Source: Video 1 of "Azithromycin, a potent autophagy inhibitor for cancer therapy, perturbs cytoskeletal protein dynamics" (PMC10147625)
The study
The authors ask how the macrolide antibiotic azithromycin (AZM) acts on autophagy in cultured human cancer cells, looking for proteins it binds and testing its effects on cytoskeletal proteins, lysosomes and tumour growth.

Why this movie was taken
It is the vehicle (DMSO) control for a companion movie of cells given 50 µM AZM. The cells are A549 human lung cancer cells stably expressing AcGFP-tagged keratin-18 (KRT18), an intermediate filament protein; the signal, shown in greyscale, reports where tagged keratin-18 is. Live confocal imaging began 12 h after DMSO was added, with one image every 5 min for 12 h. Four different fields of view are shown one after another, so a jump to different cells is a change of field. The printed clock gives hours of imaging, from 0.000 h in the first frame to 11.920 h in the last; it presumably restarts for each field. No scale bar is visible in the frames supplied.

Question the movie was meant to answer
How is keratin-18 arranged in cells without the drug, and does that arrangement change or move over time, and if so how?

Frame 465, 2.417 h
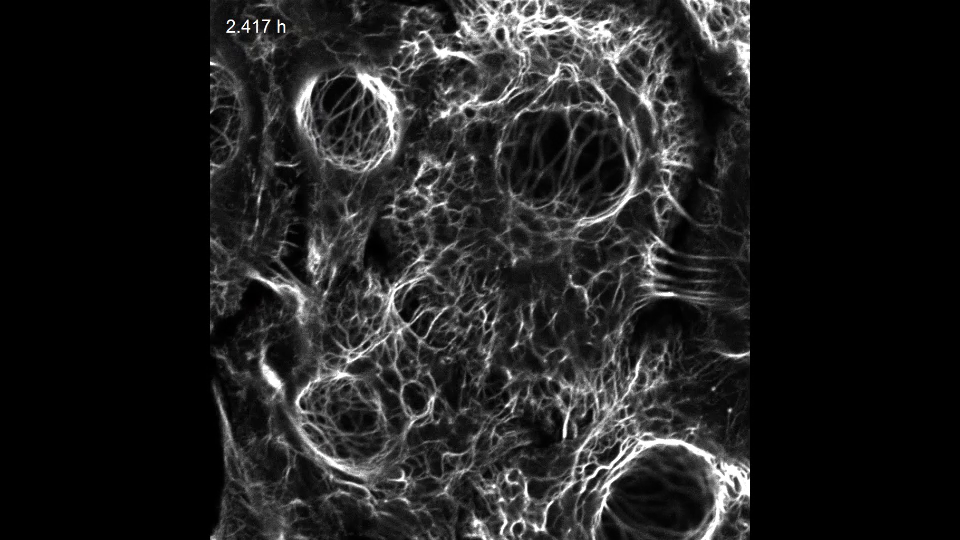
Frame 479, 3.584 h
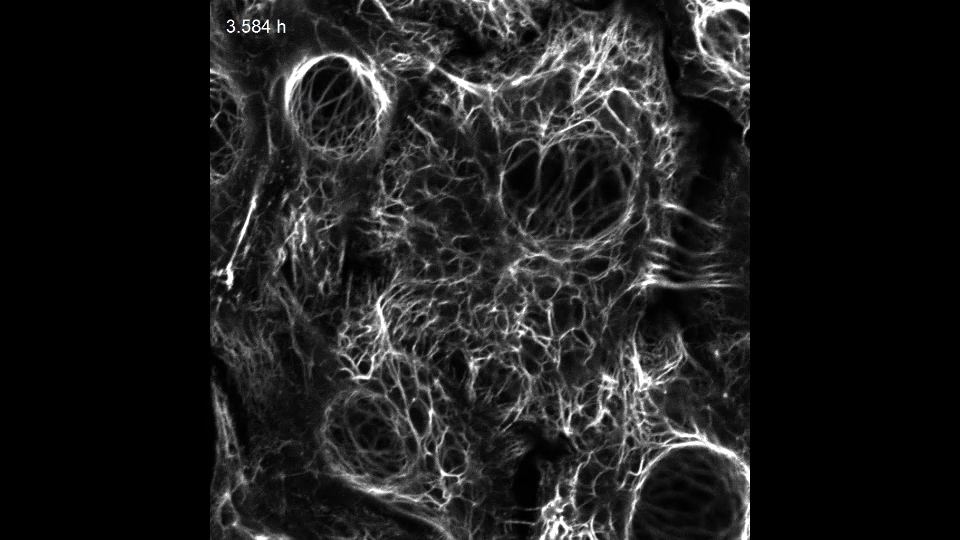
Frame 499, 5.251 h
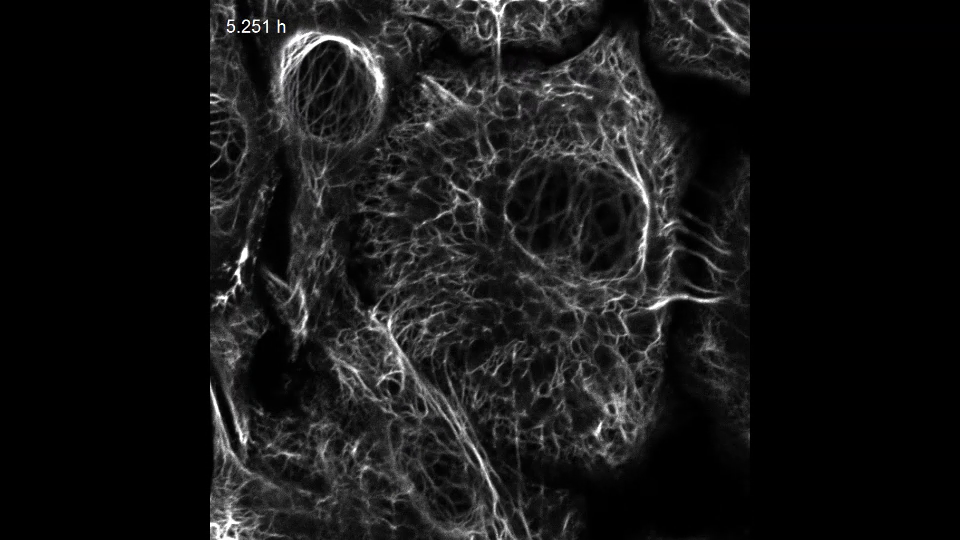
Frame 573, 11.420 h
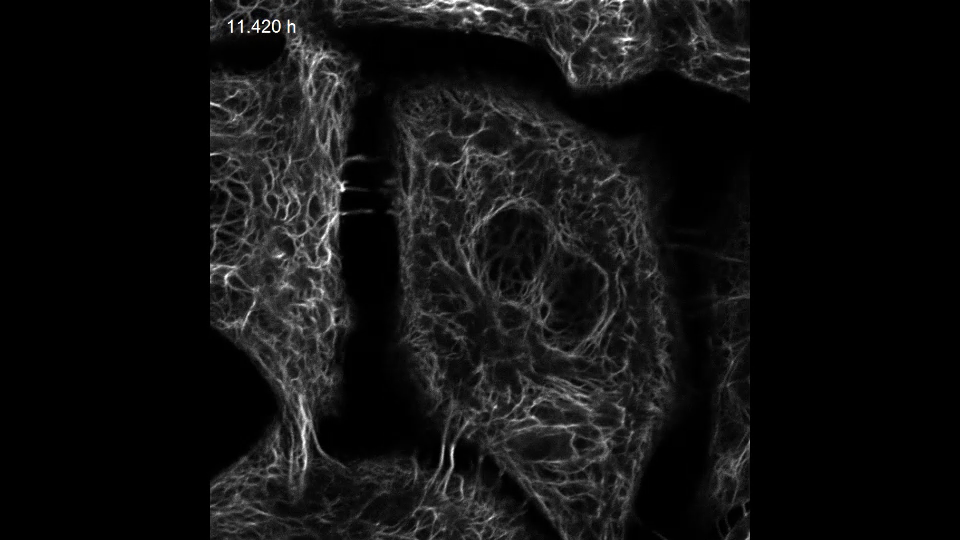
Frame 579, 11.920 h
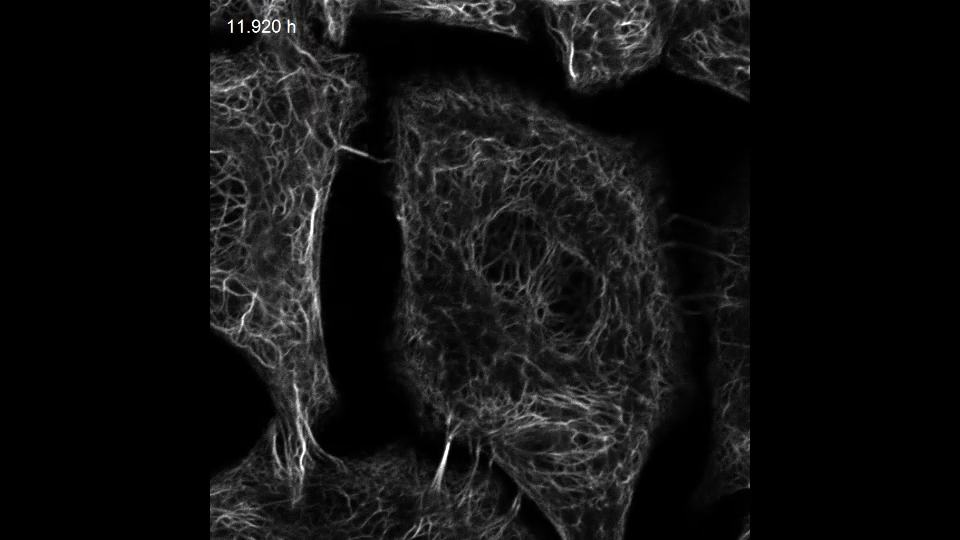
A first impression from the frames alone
One keratin cage becomes two adjoining rings after a thick bundle forms along its outer side. Seen: the cage is one oval at 5.25 h and has a heavy bundle along its outer flank at 6.25-6.34 h. It is indented by about 6.9 h and forms two rings with a keratin septum from about 7.3 h, still visible at 11.4 h. Inference: keratin may press on or stabilise a nuclear cleft, because the bundle comes before the notch. It may instead only outline a lobed nucleus, or two nuclei that were already touching. A fainter internal division may already be present at 5.0-5.25 h, which would favour the passive reading. The notes report the shape but do not test the order of bundle and cleft.

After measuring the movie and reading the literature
Keratin cage becomes two rings; cause unproven
In one untreated lung cancer cell the keratin cage around the nucleus ends as two touching rings, but two lobes are already visible before the nearby thick bundle reaches half its strength, so the film does not show that the bundle made the cleft and cannot tell whether the nucleus was lobed from the start.

The first reader saw a keratin-18 cage turn from one oval into two rings after a thick bundle formed on its outer side, and asked whether keratin presses a cleft into the nucleus.

What cannot be tested comes first. There is no DNA or lamin label, z-stack or perturbation, so nuclear shape and cause are inferred. Everything concerns one cell.

The bundle and the final two rings are real. Flank brightness roughly doubles, reaching 10% of its rise at 4.50 h, half at 5.33 h and its peak at 6.08 h, then falls below half at 7.08 h. Two rings are plain by 7.3-7.8 h and last to 12 h. No frames are repeated.

The stated order is not secure. Enlarged frames show two rounded contours meeting at the midline at 4.75-5.17 h, before the bundle is half grown but just after it starts to rise. The bundle's peak therefore did not start the division; its first weak stage cannot be ruled out.

I tested whether the division was there from the beginning by comparing midline and lobe brightness, using the best axis for every cage. The test cage scored 1.83-2.12 in five of five samples up to 2.2 h, 1.42-1.59 in four of four at 2.7-4.2 h and 1.93-2.57 in fifteen of fifteen from 4.67 h. Of 25 views of six other cages, 23 scored below 1.5, but one cage with strands over its nucleus reached 2.07. Only one of nine early test samples exceeded that. The test is inconclusive: early strands could mimic a division, and the mid-period dip goes against a constantly visible one.

The geometry leans against pressing. The bundle lies outside one lobe, not in the groove, and the lower notch is deepest after the bundle has gone. The likeliest reading, at about 60%, is that keratin outlines a bilobed nucleus or two touching nuclei; a focus change may contribute. Keratin in the groove might help hold the cleft, which is untested.

None of four other keratin movies shows the sequence in sampled frames. The source paper discusses keratin movement and fibre thickness only. The nearest paper opened reports vimentin in nuclear hollows and no effect of removing keratin 8 or 18 in MDA-MB-231 cells. What remains new is one live example of a two-ring keratin cage. Interest is low.

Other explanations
1) The bundle presses on the nucleus and starts the cleft (about 12%). For: its 10-25% rise at 4.50-4.67 h comes just before clear lobes at 4.75-5.17 h. Against: bundle then weak and on the flank, not in the groove; notch deepens after it disperses.
2) Keratin in the groove stabilises or deepens a cleft (about 10%). For: lower septum contrast rises from about 2 to 6.5 between 7.1 and 8.3 h as the notch deepens. Against: filaments merely collecting in a groove would look the same.
3) Change of focal plane exposes the waist of an unchanged nucleus (about 15% as main cause). For: mesh over the nucleus gives way to a rim view at about 5 h. Against: lumen floor steady; notch changes over hours.
4) Nuclear division or fragmentation during the film (about 3%). Against: none of the cell rounding with keratin granules seen in dividing cells of Video 2, frames 205-208, was seen.

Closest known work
Nearest: PMC11647624 (passages read). Same: intermediate filaments gathered in nuclear hollows, with A549 also tested. Differs: vimentin; depleting keratin 8 or 18 did not change nuclear dysmorphia in MDA-MB-231, which counts against a keratin role in that line.
PMC6590062 (passages read): vimentin rings deform nuclei during adhesion; differs in protein, stage and RPE1 cells.
PMC13558057 (passages read): keratin bundling with the nucleus leaving its cage under stretch; differs in stretch and in having no two-ring cage in passages read.
PMC8979588 (passages read): 3D maps of keratin around nuclei; no divided cages in passages read.
PMC10627833 and PMC13672370: abstracts only, not opened.
Left as new: only a live keratin-18 example, in 1 cell, of a cage seen as two rings over hours.

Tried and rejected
My earlier claim that the midline score shows a division from the first hours: with 25 reference views and position jitter, a field-2 cage scored 2.07 and only 1 of 9 early test samples beat it, so I withdrew it (weaker first version). Cage outline by watershed leaked before 3 h and in some later frames. Cage area as a sign of two nuclei: 13,300 px2 against 5,900-9,500 for neighbours but up to 13,600 in other fields, so not diagnostic. First septum/floor curve contaminated by overlying strands. Literature searches found no direct match for divided keratin cages.

